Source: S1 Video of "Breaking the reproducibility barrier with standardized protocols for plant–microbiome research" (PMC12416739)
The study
Five laboratories grow the model grass Brachypodium distachyon in sterile, transparent growth devices (EcoFAB 2.0) with defined bacterial communities that either include or lack one strain, Paraburkholderia sp. OAS925, and compare plants, microbes and root exudates.

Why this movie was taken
It is a follow-up on that single strain. Three-day-old seedlings in half-strength MS liquid medium were inoculated with Paraburkholderia sp. OAS925 carrying a plasmid for red fluorescent protein (starting OD600 0.01) and filmed on an inverted EVOS M5000 microscope 1 day after inoculation. Red (TxRed channel) reports the labelled bacteria; plant autofluorescence can also appear in this channel, and uninoculated plants served as the control for it. Single panel. The caption calls it a Z-stack, so the focus is expected to move through depth; it is not stated how frames map to depth or to time. The root region, magnification, scale and frame interval are not given; no clock or scale bar is visible in the frames supplied. Whether bright-field is merged in is not stated for this movie.

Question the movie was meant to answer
One day after inoculation, where are the labelled bacteria relative to the root, and how do they behave?

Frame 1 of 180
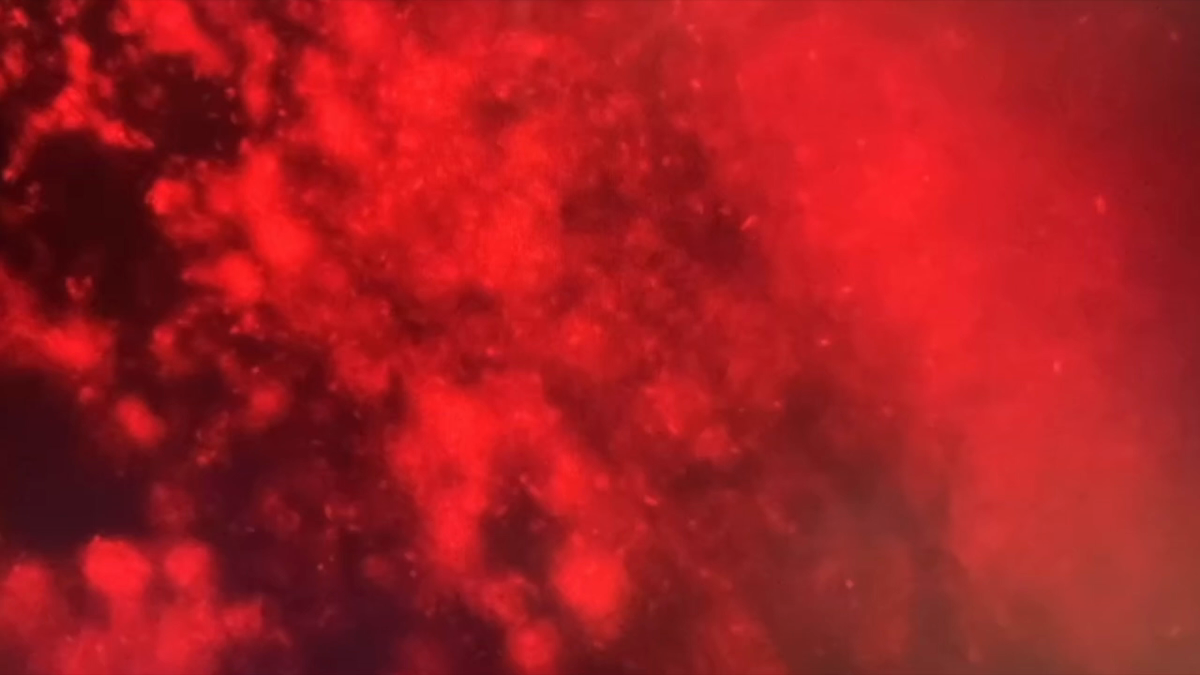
A young Brachypodium root and Paraburkholderia sp. OAS925 share this liquid medium. Grass roots are known to release sugars, organic acids and amino acids, along with mucilage and shed cap cells, and this supply feeds bacteria at the root surface. Related Paraburkholderia swim with flagella, follow chemical gradients and then attach, often building matrix-bound aggregates. The experiment asks where on this scale, from free swimmer to settled colonist, the OAS925 cells sit after one day.

The bacteria have already built a dense, patchy population here. RFP signal fills rounded and irregular clumps that merge into a larger mass, separated by gaps with few labelled cells. Small specks, some short and rod-like, lie along clump edges and in the gaps, and are probably single bacteria or small groups. Because inoculation began at OD600 0.01, growth on exudates together with clustering probably produced this density, though the frame shows neither process.

The broad, smooth band beside the clumps may be root tissue, bacteria out of focus, or both; plant autofluorescence could contribute, and no root cell outlines settle it. Attachment to the root therefore remains unproven, and one frame cannot tell swimming cells from drifting or fixed ones.

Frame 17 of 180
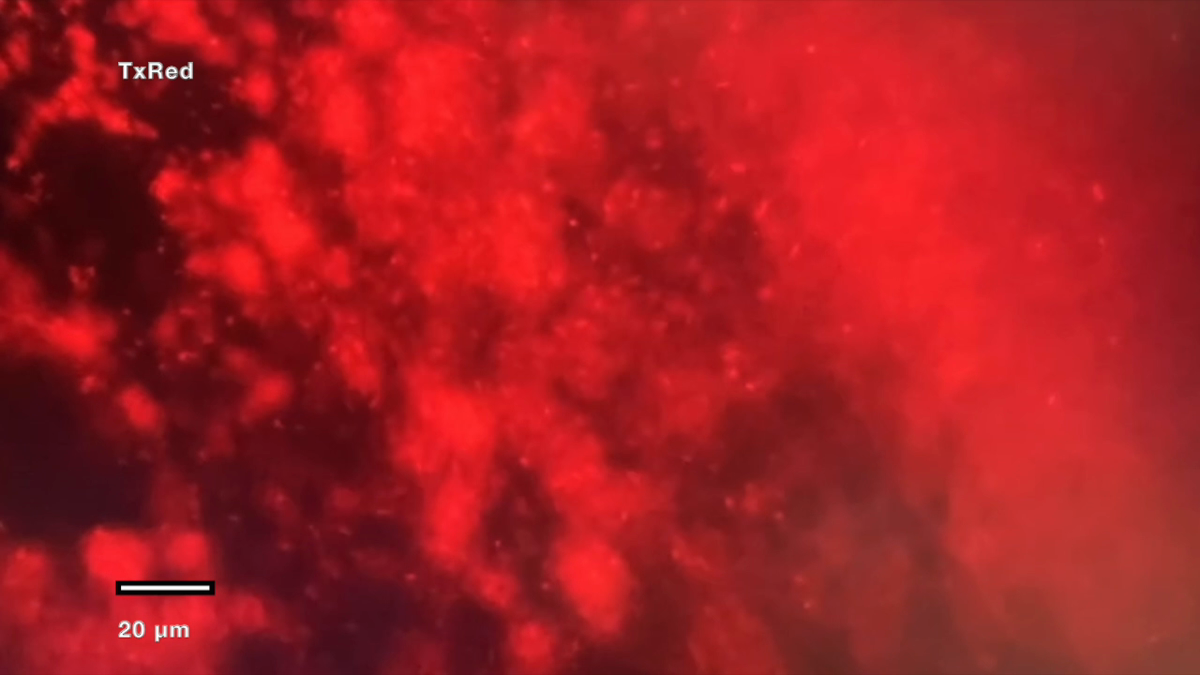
The OAS925 population appears split into a settled fraction and a loose one. The large RFP-bright clumps keep their outlines and arrangement while the whole scene shifts by about 2 µm, as expected of cells held together by matrix or stuck to a surface, though the matrix itself is not labelled. Between them, small specks keep changing position and number. By the 20 µm scale bar, the specks are a few micrometres or less, fitting single bacteria or pairs, while many clumps are around 10 µm across and could hold many cells.

Some specks are truly travelling rather than only coming in and out of focus: one over the broad band can be followed continuously for roughly 8-10 µm along a nearly straight path. Flagellar swimming is a likely cause, but a single path could also be carried by flow, and the frame interval is unknown, so no speed can be given.

In one gap, a hazy rounded patch about 15-16 µm wide comes up, filled with signal and dotted with specks. It is probably an out-of-focus group of bacteria. The smooth band is unchanged, so its identity stays open.

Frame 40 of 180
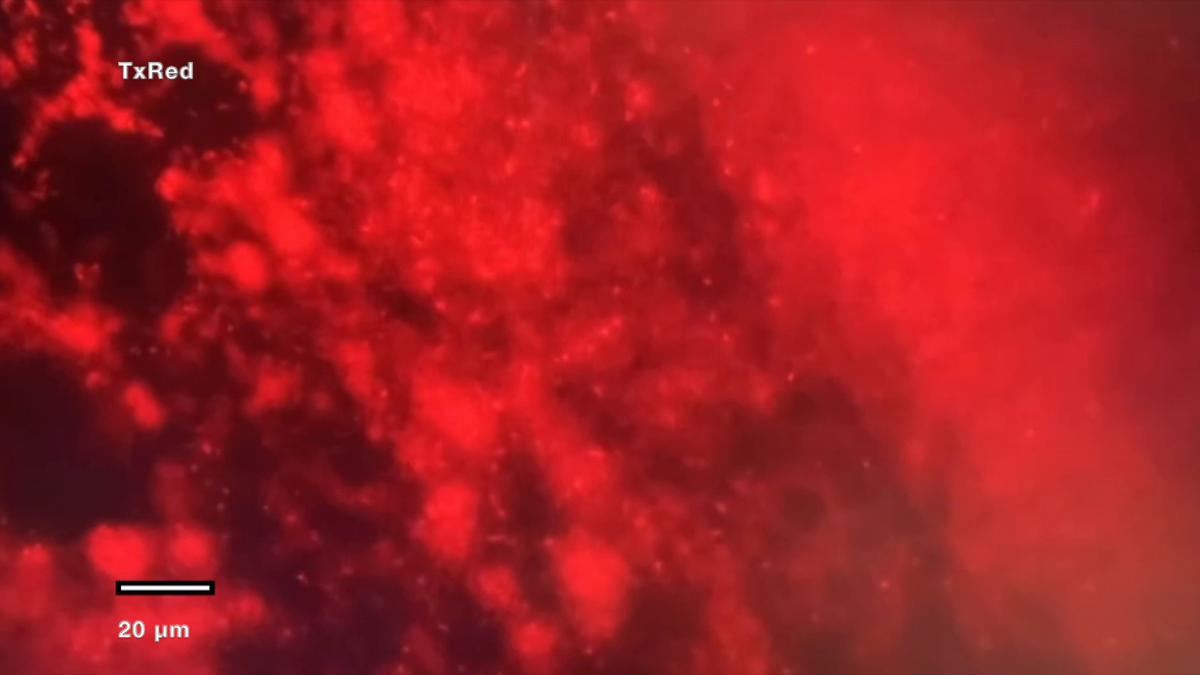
The aggregated bacteria now show their make-up more clearly: clumps beside the open gaps, smooth before, resolve into beaded strings and grains about the size of single cells. This supports the view that they are packed OAS925 cells rather than glowing plant debris, although RFP cannot show what binds them. Focus has probably moved slightly, since sharpening occurs while the clumps keep their arrangement.

Loose bacteria move among these anchored clumps, and they do not all go the same way: two specks on different sides of the gap each cover about 12 µm along fairly straight paths, in nearly opposite directions. One uniform current would not do this, so swimming becomes the likelier explanation. A row of specks about 18 µm long appears late across a hazy lump beside the central mass; it could be cells lined up on an unlabelled strand, grains on that lump coming into focus, or a chance alignment.

One elongated clump in the central mass gradually develops a dim break, and small gaps open and close around it. Refocusing or local loosening could explain this; growth or dispersal is not shown. The broad band remains smooth and unidentified.

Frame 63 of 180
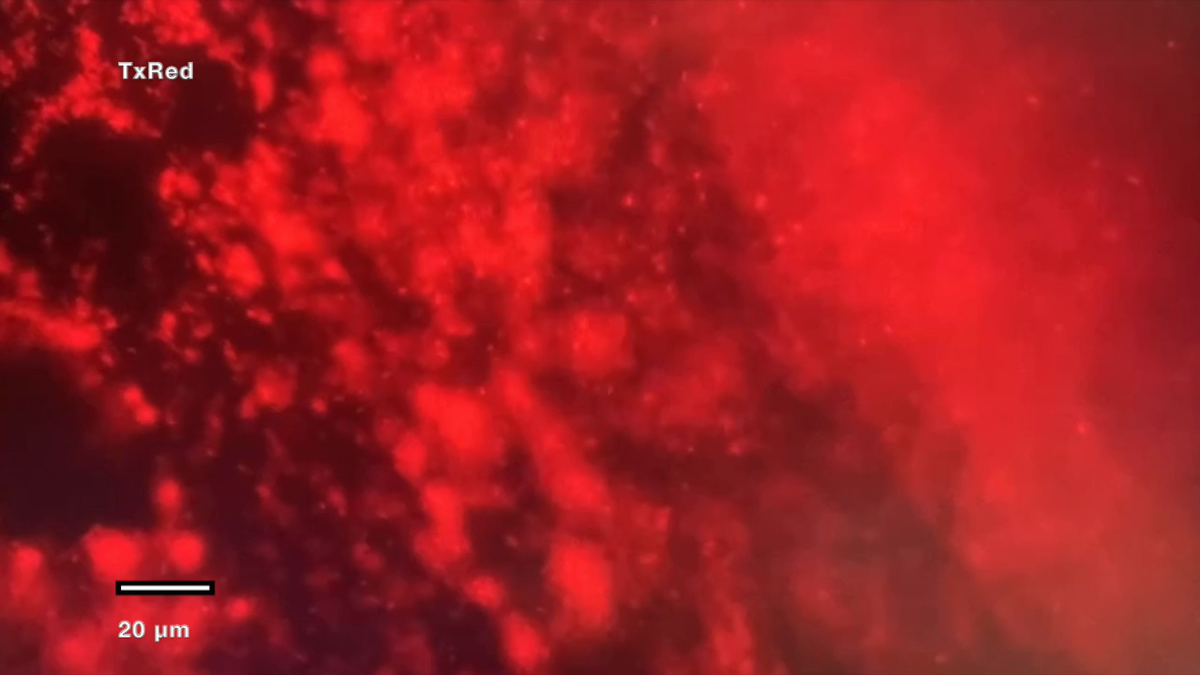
The settled OAS925 population now looks like a three-dimensional set of separate aggregates rather than one continuous mat. A rounded clump about 12-13 µm wide emerges gradually beside the central mass, staying in one place as its outline strengthens, while the hazy mass breaks into lumps with darker channels between them. Many neighbouring clumps sharpen in place over the same period, so the focal plane has probably moved into a layer where they lie. No stream of bacteria feeds the clump. Such channels could let medium and root exudates reach inner cells, though flow through them is not shown.

The row of specks noted earlier lies on the very spot where this clump emerges, and it fades over a few frames into the hazy lump. It was therefore probably grains on the upper or lower face of the clump, seen before the focus reached its body, although a brief alignment remains possible.

A loose cell follows the margin of the broad band for about 13 µm, passing another speck that stays nearly still. Such different behaviour so close together fits a swimming cell beside a held one better than a shared current. The band's margin has softened without revealing root cells, so attachment to the root remains untested.

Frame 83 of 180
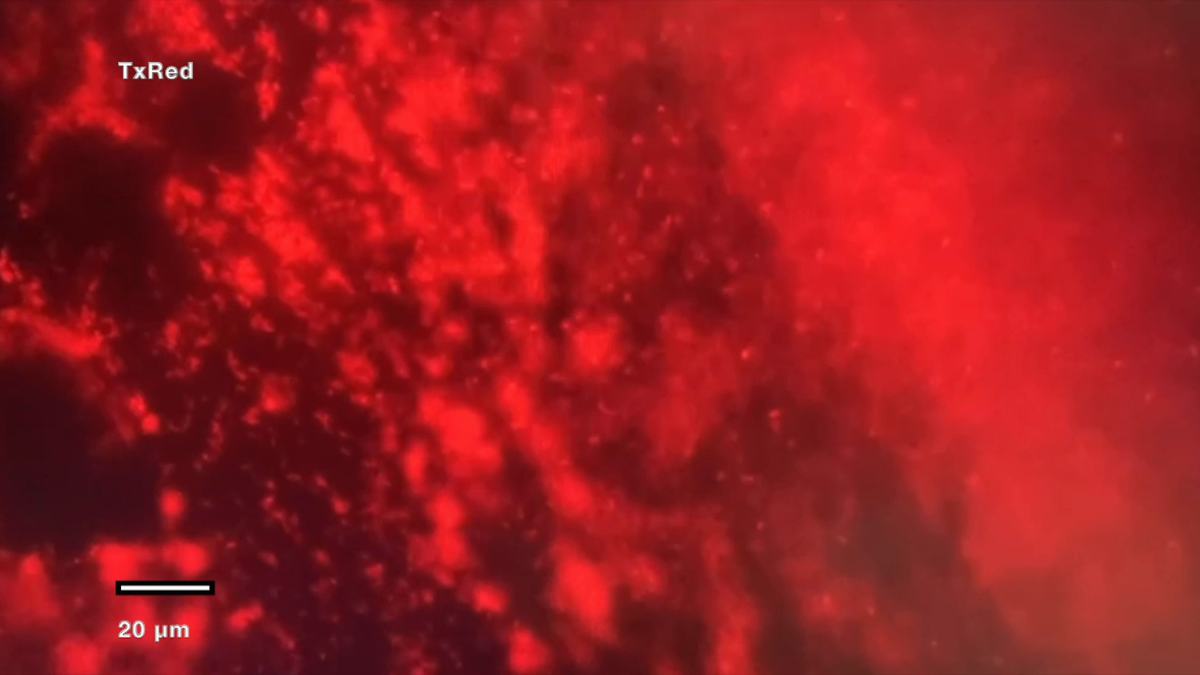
Free OAS925 cells are now clearly resolved alongside the aggregates. In the gap between the central mass and the broad band, specks become more numerous and crisper late in the interval; several are short rods about 2-3 µm long, fitting single bacteria or dividing pairs, although movement during exposure could also stretch them. One can be followed for about 7 µm against the slow shift of the scene, so it is not simply carried with it. Together with the earlier independent paths this makes swimming probable, though flagella are not seen.

The settled population keeps its layout, sliding about 2 µm as one piece, while the central mass opens further into lumps and an angular, wall-like ridge beside a darker hollow. Clumps around one large empty pocket lose their grain as cells elsewhere sharpen, pointing to refocusing rather than dispersal or a burst of growth. The rounded clump noted earlier keeps its place among its neighbours but narrows to about 10 µm, favouring a focal plane passing through it over recruitment of new cells.

The band still shows no root cells, so attachment remains unproven.

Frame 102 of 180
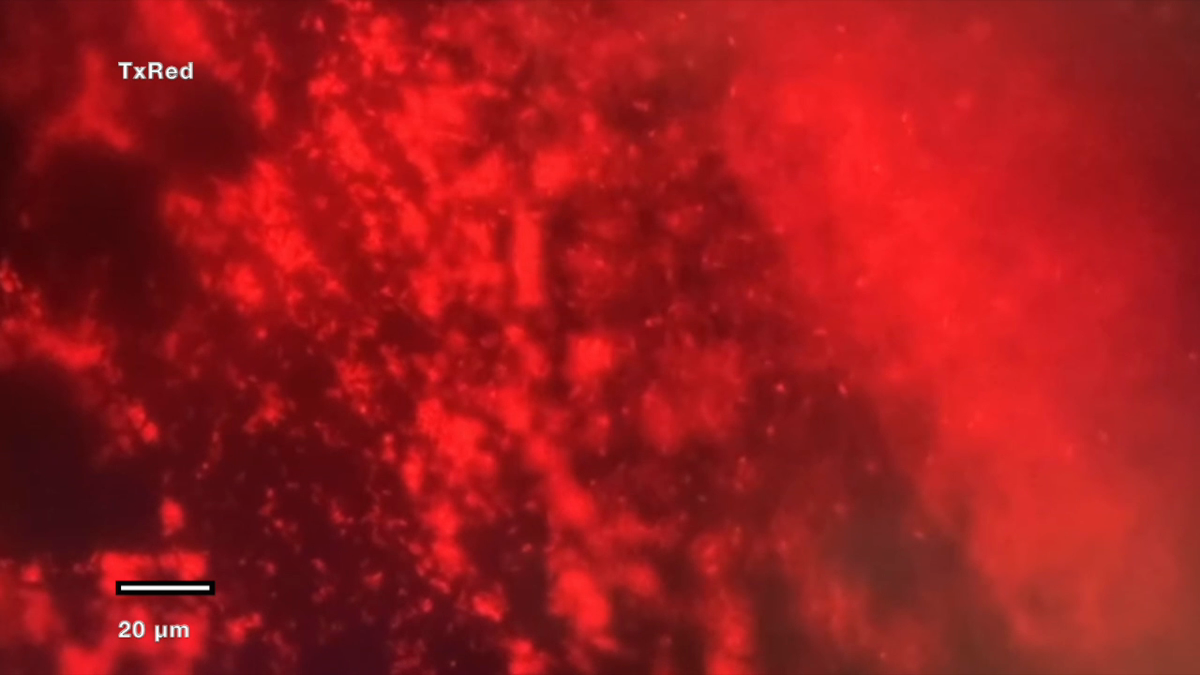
The settled OAS925 population still holds its layout, but one part now looks shaped by something other than bacterial clustering. The angular ridge in the central mass separates from its neighbours, first along one side and then around its ends, leaving a straight-sided block about 6 µm wide and just over 20 µm long. It keeps its place among the other clumps while the dark borders sharpen, so refocusing explains this better than cells moving apart. Bacteria packed in a narrow space between plant cell walls, or coating a shed root cell, could produce such straight edges; autofluorescent plant material is another possibility, because no grains resolve inside it. My earlier view that the aggregates are packed OAS925 cells should therefore not be extended to this block.

The nearby rounded clump stays about 10 µm wide. Clumps, pockets and band together slide about 2 µm, so this is a shift of the sample or stage, not bacterial migration. Single bacteria behave differently: individual cells run 8-10 µm through the gap and near the band's margin without visibly accumulating there, so contact with that surface, if it is root, may be brief.

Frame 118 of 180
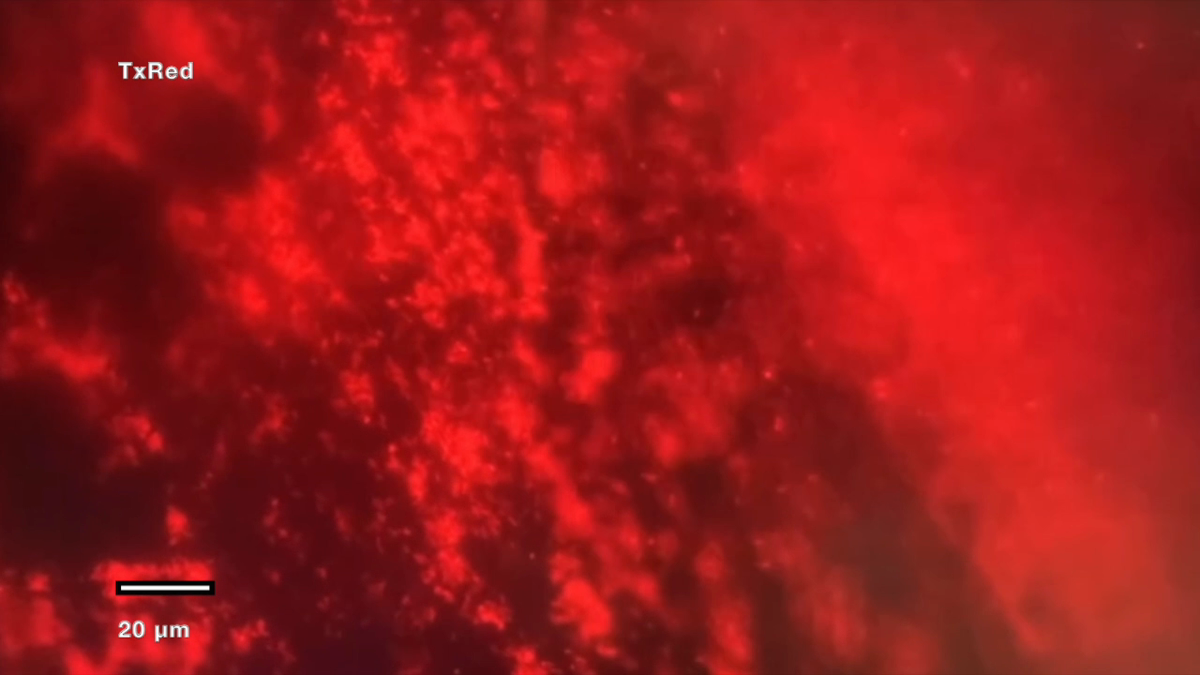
The central aggregates now look more like irregular packed bacteria, including the structure I suspected of being plant-shaped. The straight-sided block loses its square upper end, which first bends toward its neighbours and then tapers, and by the end its margin is bumpy with cell-sized grains. My earlier emphasis on plant walls therefore weakens, although a bacterial coat on plant material remains possible. The central mass beside it resolves into beads and short strings, while clumps next to the large empty pockets blur in place. This exchange fits focus passing into another layer of a thick, settled OAS925 population, rather than cells dispersing.

In the gap toward the band, a small group of specks about 5 µm across stays near one spot over several sampled moments while others around it change. These cells may be weakly held on something unlabelled, or a small aggregate coming into focus. The band still shows no cell outlines, so root attachment remains unproven.

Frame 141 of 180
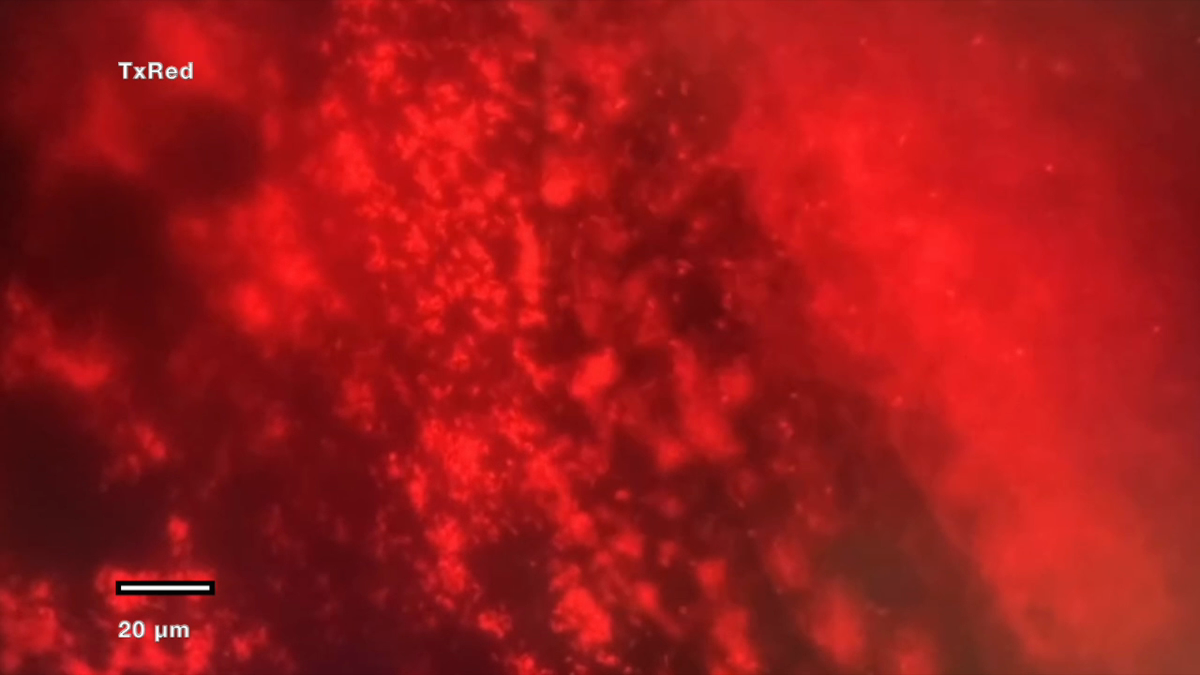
The settled OAS925 population stays anchored while focus passes further through it, and the layer appears to slope. Cells along the far side of the dark pockets lose their grain, whereas on the side facing the broad band a hazy patch separates into lumps. Neither group moves relative to the other; everything, band included, slides about 2 µm together. A colonised surface that tilts or curves, such as a root flank, could produce this pattern, but so could clumps at mixed heights.

The former block persists as a tapered strip about 5-6 µm wide, with a grainy lower end. It fits packed bacteria better than a plant wall, although its smooth upper part remains ambiguous.

The small group in the gap does not hold together: its specks change number and spacing until the cluster is lost, weakening my suggestion of weak attachment. Other cells move while aggregates hold still, one travelling about 9 µm past the grains of the central mass against the common slide. Free cells also appear as sharp points over the band, in changing positions, so they probably lie in medium in front of it rather than fixed to it.

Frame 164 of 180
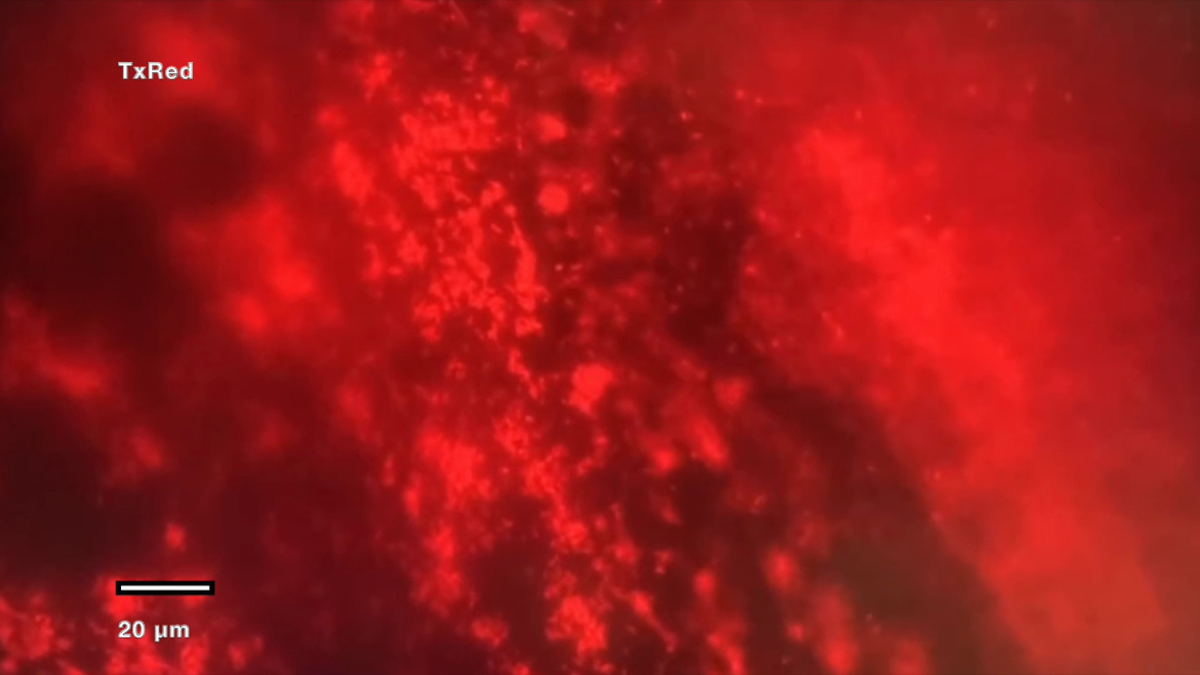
The settled OAS925 layer continues to come into focus progressively closer to the broad band, supporting a sloping or curved colonised surface. Clumps around the dark pockets blur further, while those on the band side become compact, including a rounded one about 6-7 µm wide. The clumps keep their spacing and share only the slow common slide, so the change reflects depth rather than migration. The former block thins into a curved, beaded strand about 4 µm wide, which further favours packed bacteria over a plant wall.

The band now needs a revised description: it is no longer uniformly smooth. Its near margin becomes scalloped late in the interval, with a dim lobe emerging beside the gap and mottling within its bright part. Out-of-focus bacterial clumps coating a surface could produce this, but autofluorescent root tissue could too, and no root cells resolve.

Loose cells are still on the move: one in front of the band runs about 9-10 µm, against the slide of the settled layer. A current confined to the medium is not excluded, but earlier neighbours followed independent paths, so swimming is the more probable cause.

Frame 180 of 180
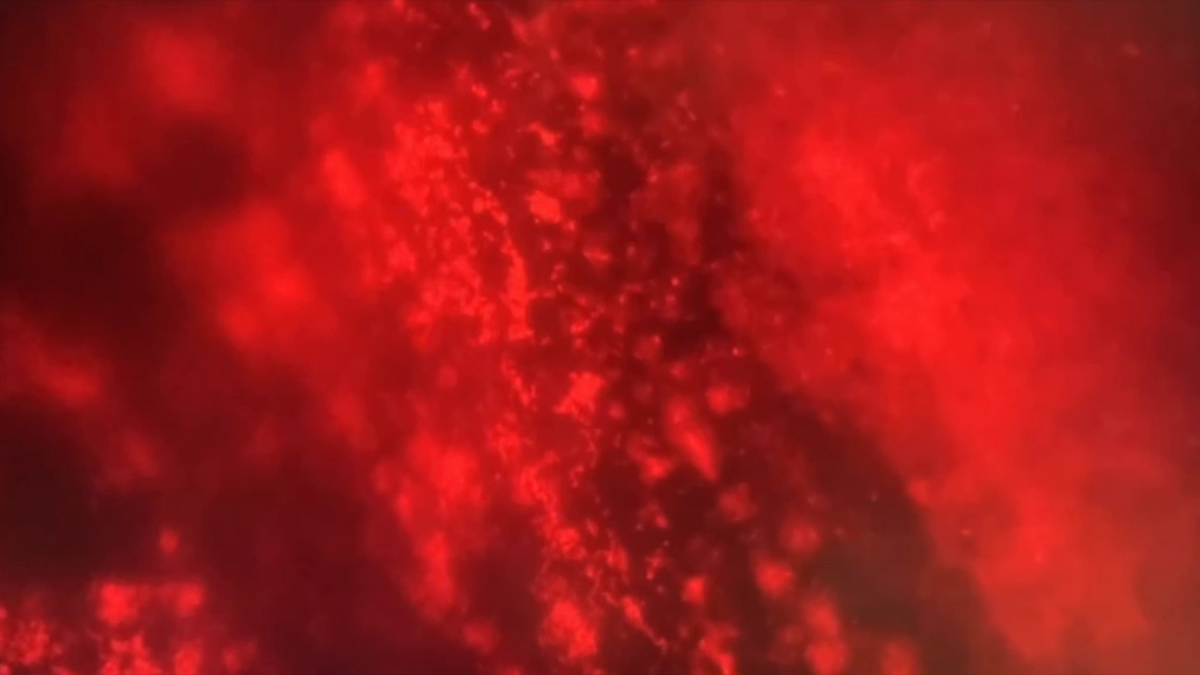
The OAS925 population ends the movie as it began: anchored aggregates with loose cells between them. The focal plane moves another step toward the broad band, so small clumps and specks sharpen along the near side of the gap, while those around the dark pockets blur further. That side of the gap, which looked sparse before, therefore also holds many small groups of bacteria. The rounded clump of 6-7 µm becomes angular and uneven at its edge while keeping its place among its neighbours, as expected when focus cuts through a loose pack of cells, and the beaded strand beside it persists.

The band itself begins to show bacteria. Small grains appear along its scalloped near margin, and a curved, beaded string about 15 µm long emerges over its bright part and holds its place for the last several frames. Settled OAS925 cells therefore probably lie on or just in front of the band, although most of it stays out of focus and no root cells resolve.

Single cells in the gap can still be followed, with runs of up to about 9 µm in one case, which supports swimming without showing its speed.

After one day, then, the movie supports coexisting settled and free bacteria. The sloping layer is probably a colonised root flank, but attachment to the root is not demonstrated here.

